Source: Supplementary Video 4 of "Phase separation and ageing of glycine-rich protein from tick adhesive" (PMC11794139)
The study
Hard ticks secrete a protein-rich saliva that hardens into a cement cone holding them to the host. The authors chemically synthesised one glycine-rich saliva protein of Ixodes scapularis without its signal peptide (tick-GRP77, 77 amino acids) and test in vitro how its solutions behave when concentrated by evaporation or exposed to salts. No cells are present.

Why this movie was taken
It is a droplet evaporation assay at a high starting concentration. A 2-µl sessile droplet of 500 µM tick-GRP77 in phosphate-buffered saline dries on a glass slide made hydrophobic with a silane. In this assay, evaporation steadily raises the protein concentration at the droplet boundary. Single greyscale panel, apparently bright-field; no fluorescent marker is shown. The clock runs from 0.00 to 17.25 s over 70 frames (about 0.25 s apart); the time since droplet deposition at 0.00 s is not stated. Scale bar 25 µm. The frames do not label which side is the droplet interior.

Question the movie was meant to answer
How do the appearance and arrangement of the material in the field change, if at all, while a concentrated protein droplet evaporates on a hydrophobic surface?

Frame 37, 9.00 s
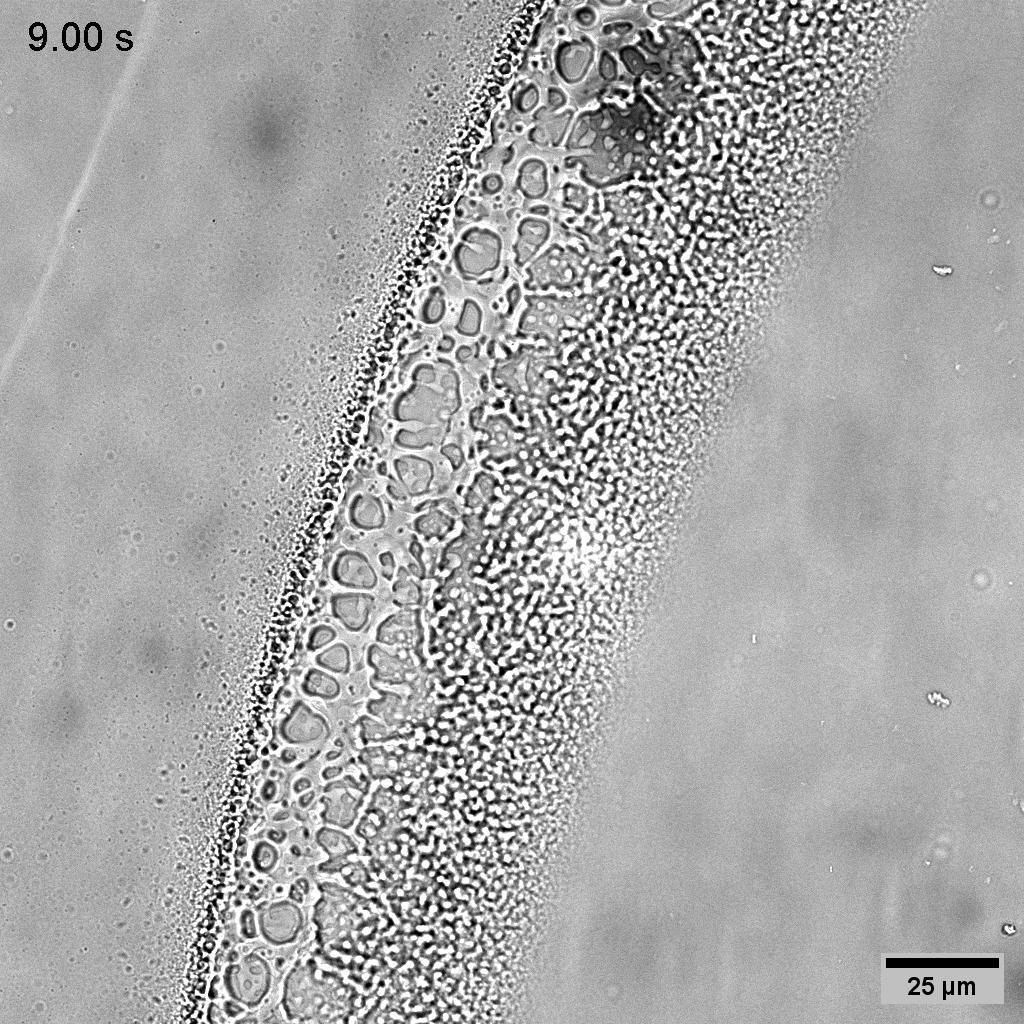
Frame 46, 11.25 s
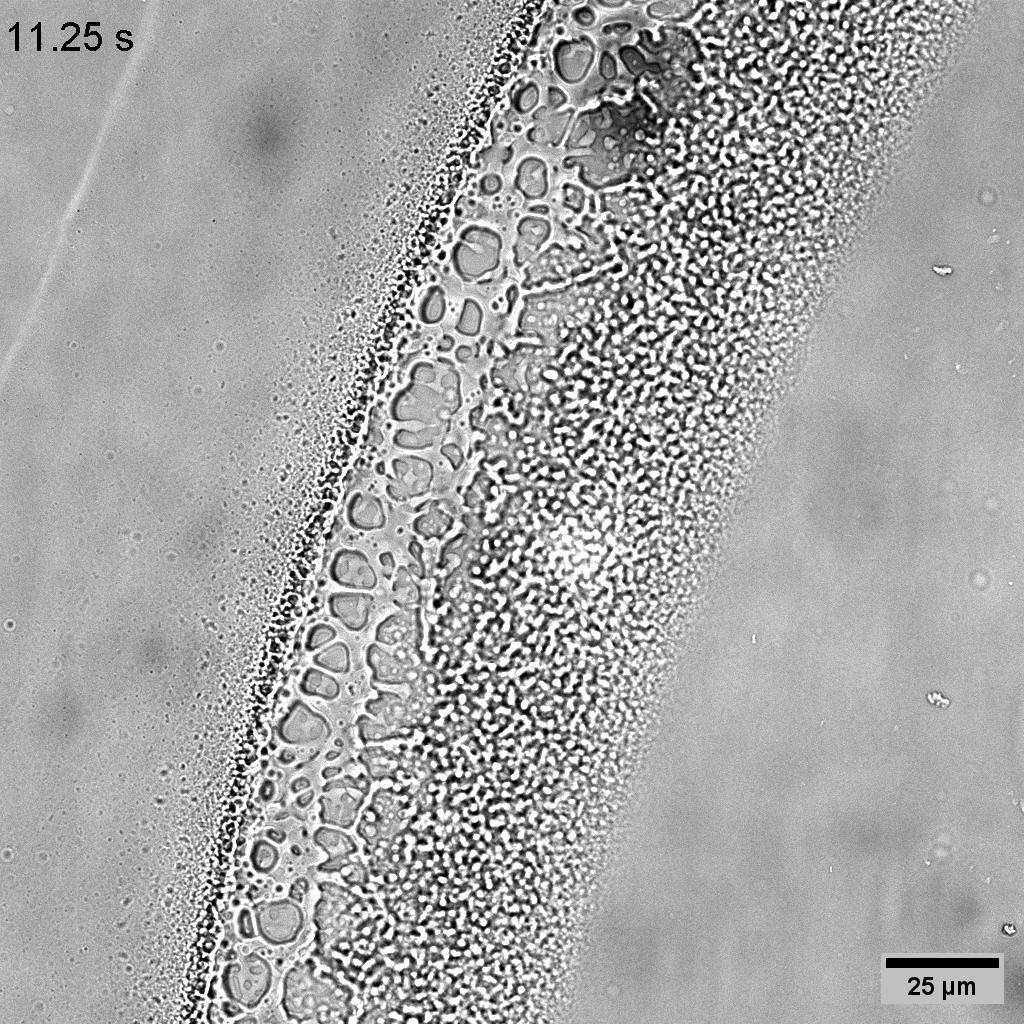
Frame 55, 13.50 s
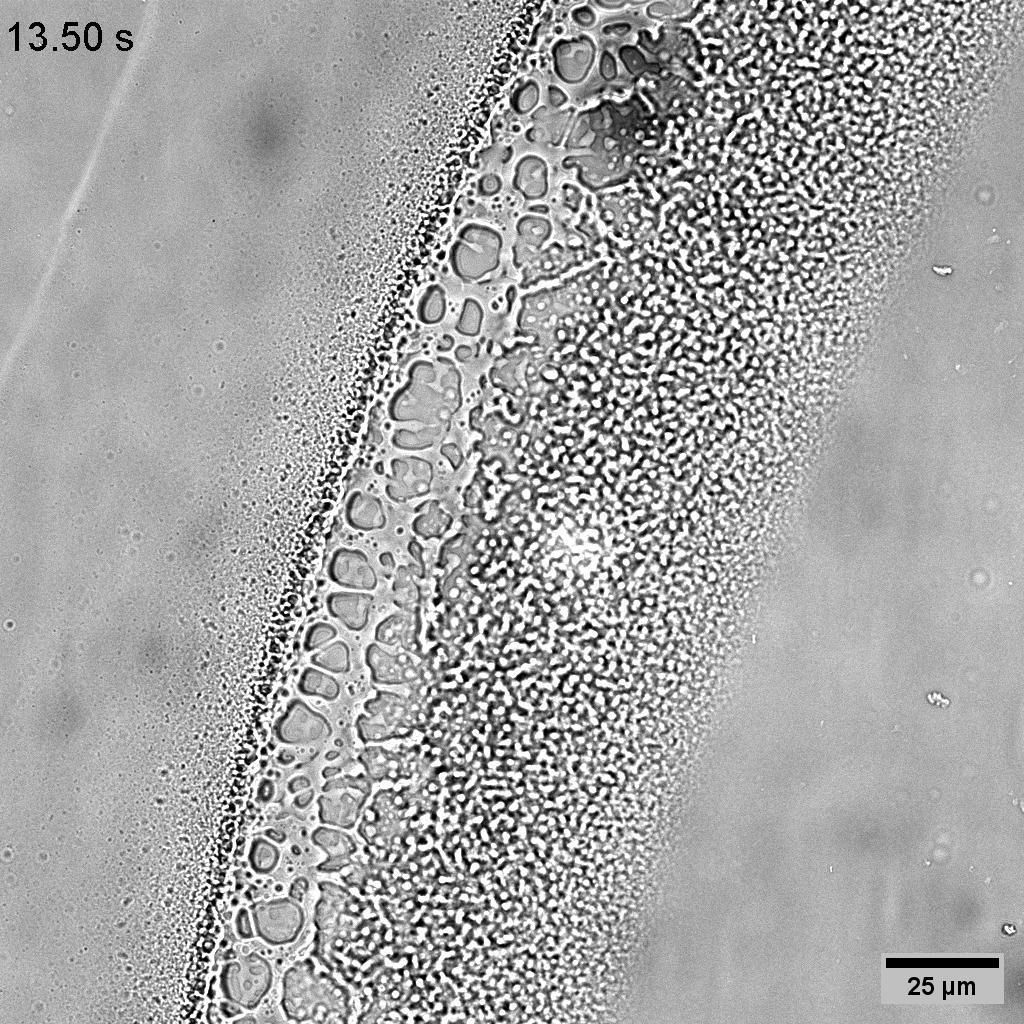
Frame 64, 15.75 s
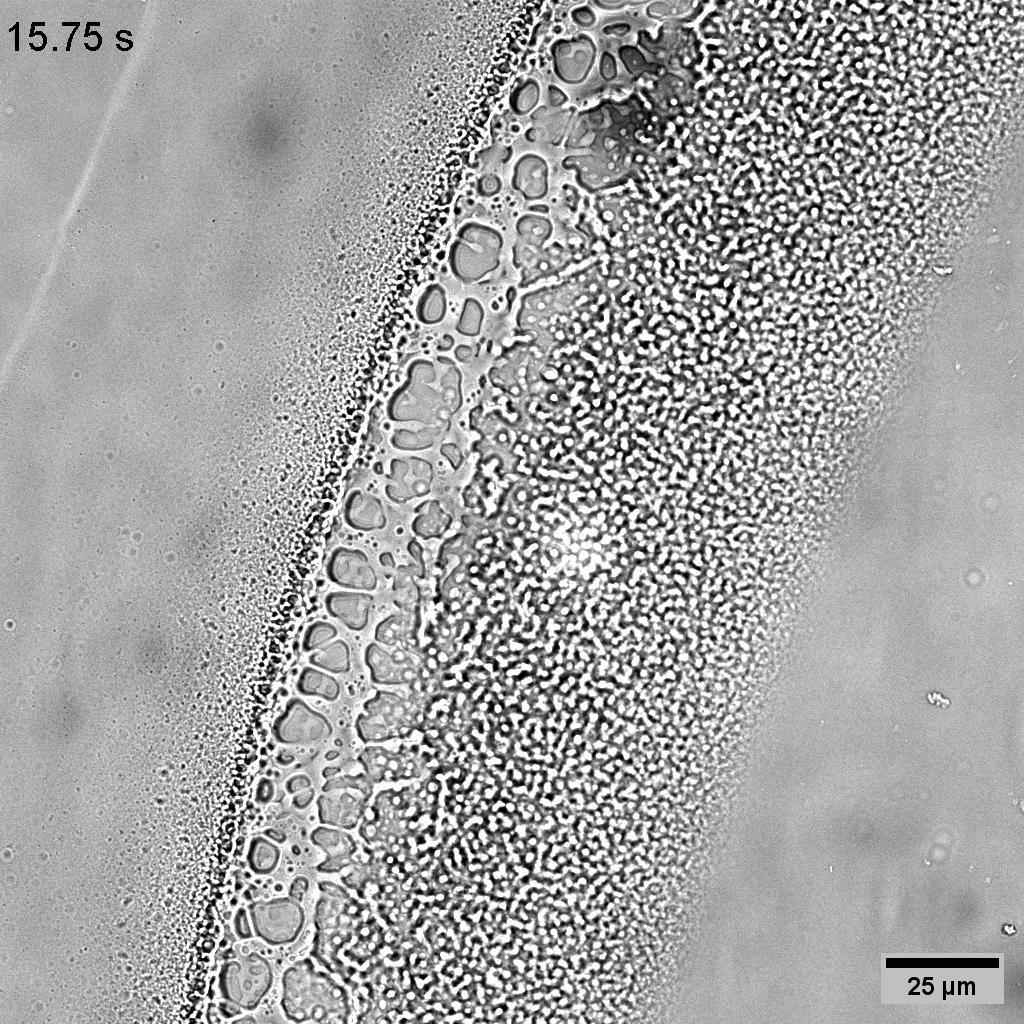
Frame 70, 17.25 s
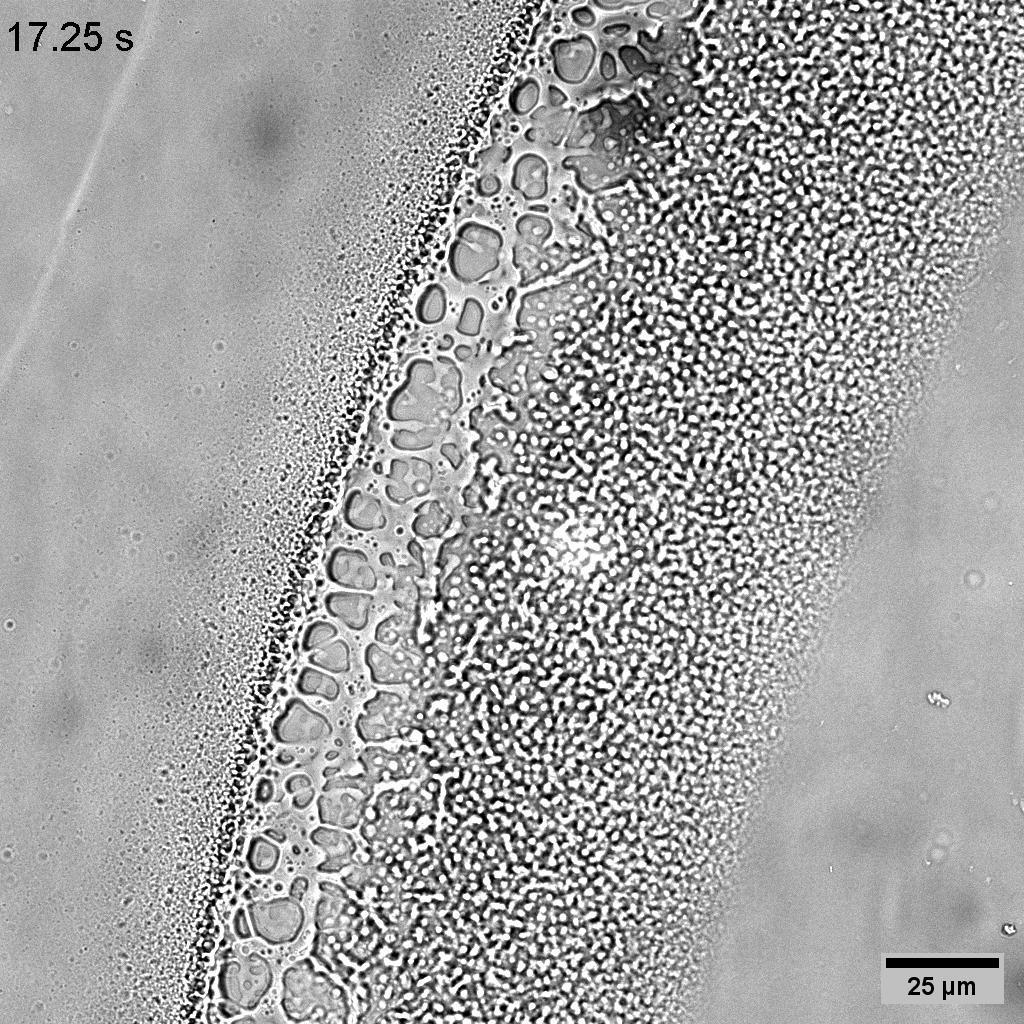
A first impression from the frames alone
The droplet edge may lay out three demixing geometries in order: dilute-in-dense, network with pockets, dense-in-dilute. Seen: by 9 s and until the end, the order from outside to inside is dark specks in smooth material, pockets enclosed by a continuous network, then bright grains and short strands in a darker background. The bodies change from dark in a lighter matrix to bright in a darker matrix. Established: the volume fraction of each phase sets which one is continuous. Inference: a gradient in overall protein concentration toward the edge would make this order a spatial cut across the two-phase region, with the geometry set by local composition as well as by age. The notes treat distance mainly as age, so this is a separate reading. Focus and droplet height can also invert contrast.

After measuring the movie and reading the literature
Drying protein droplet edge shows inside-out phase pattern
In one movie of a drying droplet of tick saliva protein, a protein-rich net with watery pockets lies near the edge and separate grains lie further in, and the line between them stays roughly in place while new grains keep forming further inward.

First, what could not be tested. The claim that local protein fraction sets the pattern needs a concentration map, and this movie has no label and no replicate. What follows is about one droplet edge.

When a droplet of tick-GRP77 dries, protein collects at its edge and separates into protein-rich and protein-poor liquids. The first reader saw three arrangements in order and proposed that local protein fraction, not only age, chooses between them.

The order is there. Outside the bead line there are dark specks in smooth material; inside it, pockets in a light network; further in, bright grains in a darker background. Bright/dark body counts switch from 16/69 to 53/13 per 1000 µm2 (frame 51).

If age alone drove the switch, the line between network and grains should follow the advancing grain front. The front moved from 44 to at least 96 µm; the line stayed near 30 µm, with a spread of 20-36 µm over eight strips in the first and last frames. Of 12 fixed bands, none turned from grains to network at any of three thresholds. At one threshold seven moved the other way, from weakly network-like to grain-like. Age does matter: young grains start near neutral and both zones sharpen, in opposite directions. Near the rim, strands merged into clean pockets. Conversion later than 17 s, gelled grains, or events before frame 1 remain open.

Focus could invert contrast. Both dark and bright dots occur in one focal plane, but boxes placed without selection support this only weakly.

Position is not composition. Contact with a protein-rich rim that swallows condensates (Supplementary Fig. 4b), wetting of the glass (seen for the C-terminal half, Fig. 3d) and droplet height also vary with distance. I give the enrichment gradient about 45% and wetting or collection about 35%.

One part of the proposal needs narrowing. The specks lie in a rim already separated by a sharp boundary and spread outward late, by about 15 µm. In Video 1 at 32 µM the rim likewise became speckled around or just after condensates appeared. Secondary demixing of a dense phase fits better than one smooth gradient. Video 1 shows the two ends without the network belt, but concentration and surface both differ.

The paper already states that the rim is an inverted, protein-rich phase with dilute droplets, shows it by confocal microscopy, and reports the 500 µM network as condensates fusing into a gel. I did not find the ordered cut or the fixed line there. Zoned, concentration-dependent networks are known in a drying polymer droplet (PMC13648271). This is a new case of a known kind.

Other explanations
1. Surface wetting, coalescence and collection at the rim (about 35%, alone or with the gradient). For: condensates fuse with the rim (Supplementary Fig. 4b); the C-terminal half of this protein visibly wets glass as flat patches beside the phase boundary (Fig. 3d); network and rim join; strands merged into clean pockets in the first seconds; surface-directed demixing gives a wetting layer then droplets (PMC7828815). Against: it must explain a belt that stays about 30 µm wide. This glass was silanised, so wetting here is not measured.

2. Age or coarsening alone (about 8%). For: the pocket zone is older; all bands sharpen with age and young grains start near neutral. Against: the line did not follow the front, and 0 of 12 bands turned from grains to network. Left open: slow conversion after 17 s, grains gelled before they could convert, and the pocket zone's history before frame 1.

3. Droplet height (about 7%): a thin wedge may force a flat film with pockets near the edge. No height data.

4. Focus or contrast inversion (about 5%): both dot polarities occur in one plane, but the unselected boxes support this only weakly.

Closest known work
Nearest: PMC11794139 (opened; the source): same dense rim, dilute droplets, condensates and network. What is left as new: the ordered cut and the line that does not follow the front, in one movie.

PMC13648271 (opened, selected passages): Pluronic-salt drying droplet; isolated clusters or a network around voids depending on starting concentration, with radial zones. Differs: synthetic block copolymer, receding contact line, no fixed inversion line in the passages read.

PMC8160217 (opened, selected passages): PEG-dextran drying droplet; demixing starts at the edge and a front moves inward; no inversion order in the passages read.

PMC8954583 (opened, selected passages): PEG-dextran; edge ring and strings set by wettability; supports the wetting rival.

PMC7828815 (opened, selected passages): simulation of surface-directed demixing.

PMC10847435, PMC10515642: abstract openings only. The earlier report the paper cites for the inverted phase (ref. 46) could not be identified, so it may already contain this.

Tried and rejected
Results against or not usable: at a threshold of -0.15 sd, 7 of 12 bands changed sign (network-like to grain-like), so 'polarity never changes', as first written, is withdrawn. Unselected boxes gave bright dots in only 14% of dark-grey boxes at 9-28 µm, so the hand-picked focus check was too favourable. Two of eight strips in frame 37 gave 13.7 and 38.0 µm. LoG dot counts over whole bands did not separate polarity because halos give equal counts. A skew threshold for the line jumped to the beads in early frames at one scale or more. Bright-field against fluorescence in Video 1 correlated near zero (0.05 to -0.12; panels look slightly offset, fluorescence blurred), so it could not calibrate contrast. The front saturates at the window edge from about frame 55. One script failed on a typing error. Eight literature searches; absence from print is weakly tested.

